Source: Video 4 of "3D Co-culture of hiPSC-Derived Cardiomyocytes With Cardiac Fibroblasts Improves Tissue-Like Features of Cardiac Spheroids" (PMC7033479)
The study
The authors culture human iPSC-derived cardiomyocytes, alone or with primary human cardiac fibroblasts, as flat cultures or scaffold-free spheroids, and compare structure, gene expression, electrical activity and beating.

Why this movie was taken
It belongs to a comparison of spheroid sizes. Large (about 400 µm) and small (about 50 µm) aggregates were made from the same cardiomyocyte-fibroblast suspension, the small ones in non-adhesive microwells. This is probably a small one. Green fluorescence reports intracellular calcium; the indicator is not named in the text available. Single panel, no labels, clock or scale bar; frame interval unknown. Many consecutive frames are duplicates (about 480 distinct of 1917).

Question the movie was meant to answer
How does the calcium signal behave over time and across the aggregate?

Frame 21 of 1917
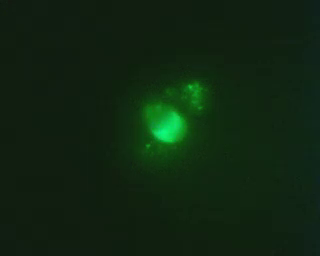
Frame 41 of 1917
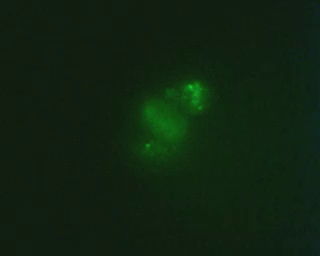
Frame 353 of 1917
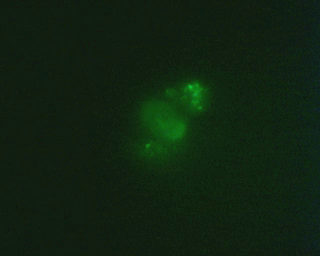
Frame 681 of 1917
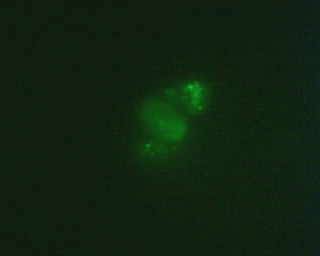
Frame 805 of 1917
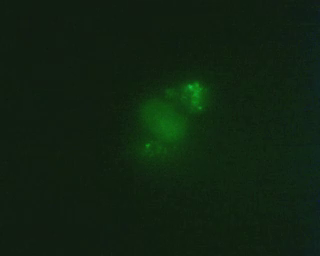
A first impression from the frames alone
The two domains overlap: a middle band lights during both leading and far beats. In leading-only beats (frames 55, 767, 973) calcium ends at a sharp border. In far-dominant frames (21, 329, 657) the bright region seems to begin further into the leading half, along a repeatable oblique edge. The kymograph also shows far stripes, including the solo one near 183, reaching into territory lit by the next leading beat. So a strip seems to belong to both domains and can light twice within about 20 frames. The notes described one border. An obliquely tilted seam would stack the two halves in widefield light. Alternatively, a junctional cell group is excited from both sides and is the relay from which both halves start. Fading leader signal may add to the overlap in the short-delay frames, so the solo beats are the key evidence.

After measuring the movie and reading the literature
Two heart-cell domains overlap, mostly without sharing cells
In one tiny clump of human heart cells that beats as two partly independent parts, the middle strip lights up with either part, and when both fire together its brightness nearly adds up, as expected if mostly different cells of each part overlap in the image rather than one shared group firing with both.

What could not be tested comes first: there is no depth information and only one small aggregate, so whether the two halves are stacked or interdigitated remains open.

The aggregate beats as two partly independent domains: a leader that fires regularly and a far half that joins only some beats. The first reader noticed that a middle band seems to belong to both. That is correct. Across 32 lead-only beats the leader ends at a repeatable border (SD about 0.3 px). In 6 of 6 far-solo beats the far half crosses it, by a median of 8.5-11 px in five and 4 px in the sixth, which is distorted by a fading leader. The aggregate is about 52 px long. The clearest case is frames 177-205: the far half lights alone, fades, then the leader lights the same strip. Drift and contraction are too small to explain this, and equal blur of abutting domains cannot put both above 60% of plateau over 7 px.

What is the strip? The reader offered stacked halves or one junctional group excited from both sides. Beats in which both halves fire together test this: one group should give about one transient, whereas two populations should add. I learned patterns from solo beats, set amplitudes outside the strip and predicted the strip. Signal was nearer the sum in 23 of 23 frames from 10 of 10 events, or 20 of 22 frames and 9 of 10 events with simpler templates. In the five events with delays of 0-4 frames the strip-to-leader ratio was 1.58-1.96, above the largest of 32 lead-only beats, 1.41. An injected, fully shared strip would have been recognized. Against a pure two-population reading, median shared fractions of 0.01-0.18 and scattered higher frames leave room for up to about a third shared, though saturation and six-beat templates can produce that.

So, in this aggregate, the strip is mostly different cells of the two domains projected on each other. The gradual far taper suggests an oblique, wedge-like seam; that is inference. The relay idea is only partly supported: far-solo beats start at the seam in 6 of 6, but by less than one sampled frame, with an arc directly visible in three. Nothing shows that the leader starts there, and what couples the halves is untested.

The paper reports non-synchronized calcium release in small aggregates, but the parts seen do not map domains; its supplementary figure plots a large spheroid. Two-component signals at a slowly coupled middle zone and optical summing through tissue are known. The overlap is real but ordinary in kind: a caution that a shared-looking strip in widefield need not be shared cells.

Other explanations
(1) One junctional cell group excited from both sides as the bulk of the strip: about 7%. For: strip lights in both beat types; far beats start at the seam. Against: full sharing would be recovered as about 1.0, and the events give about 0-0.2. A minority shared group is not excluded.
(2) Optical blur of two abutting domains: about 5%. Blur also adds, so additivity alone does not exclude it. Against: 7 px with both above 60% versus 0 in the null, and sharp outer rims (leader tip 0.93 to 0.32 in 5 px). The null assumed equal blur and uniform thickness; a strongly defocused far half was not modelled, though its lateral rim is about as sharp as the leader's.
(3) Fading leader signal: under 2% for the early far-solo frames (leader 7-17 at 177-189, 461-465, 1169-1181). It does distort the 1841-1857 beat (leader about 20).
(4) Contraction shifting the border: about 3%. Leader edge moves only 0.5-0.9 px within a beat, outward.
(5) Extra calcium release in shared cells when both inputs coincide: about 3%; it would have to match the sum by chance. Not tested separately.

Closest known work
Nearest opened: PMC5929561 (by keyword), fused cardiac spheroids, voltage mapping. Same: a middle zone shows two depolarizations, one in time with each side. Differs: the middle is a fibroblast spheroid with electrotonic coupling, so the same zone responds to both sides; the passages read test no summed overlap of two firing populations.
PMC6798176 (by keyword): optical signals sum over a tissue volume with asynchronous activation. Same principle; differs: whole mouse heart, voltage upstroke.
PMC8313529 (by keyword): paired cardiac spheroids synchronize under compression; no overlap map in the passages read.
PMC9970973 (abstract only): volumetric light-sheet calcium imaging of co-cultures, the sort of method needed.
Left as new: only the map and additivity test of an overlap strip in one small iPSC aggregate.

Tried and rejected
Relay for both halves: leader onset is flat within 0.3 file frame (interpolated), so no leader origin can be named. This does not disprove a relay.
Far-only maps stopping at the leader border (the reader's refuter): rejected in 6 of 6 beats.
Blur alone: rejected under an equal-blur null.
First additivity script failed on an index error, rerun in a check.
One-component templates leave a time trend, above the sum early and below it late, because the strip leads the far tip; two components reduce it.
A repeatable small spot inside the leader half (U about -12, V about +6) is brighter than its surround in 6 of 6 far-solo beats (e.g. 46 versus 26 at 181; weak at 461, 33 versus 29). It may be a far-domain nub; one spot, not pursued.

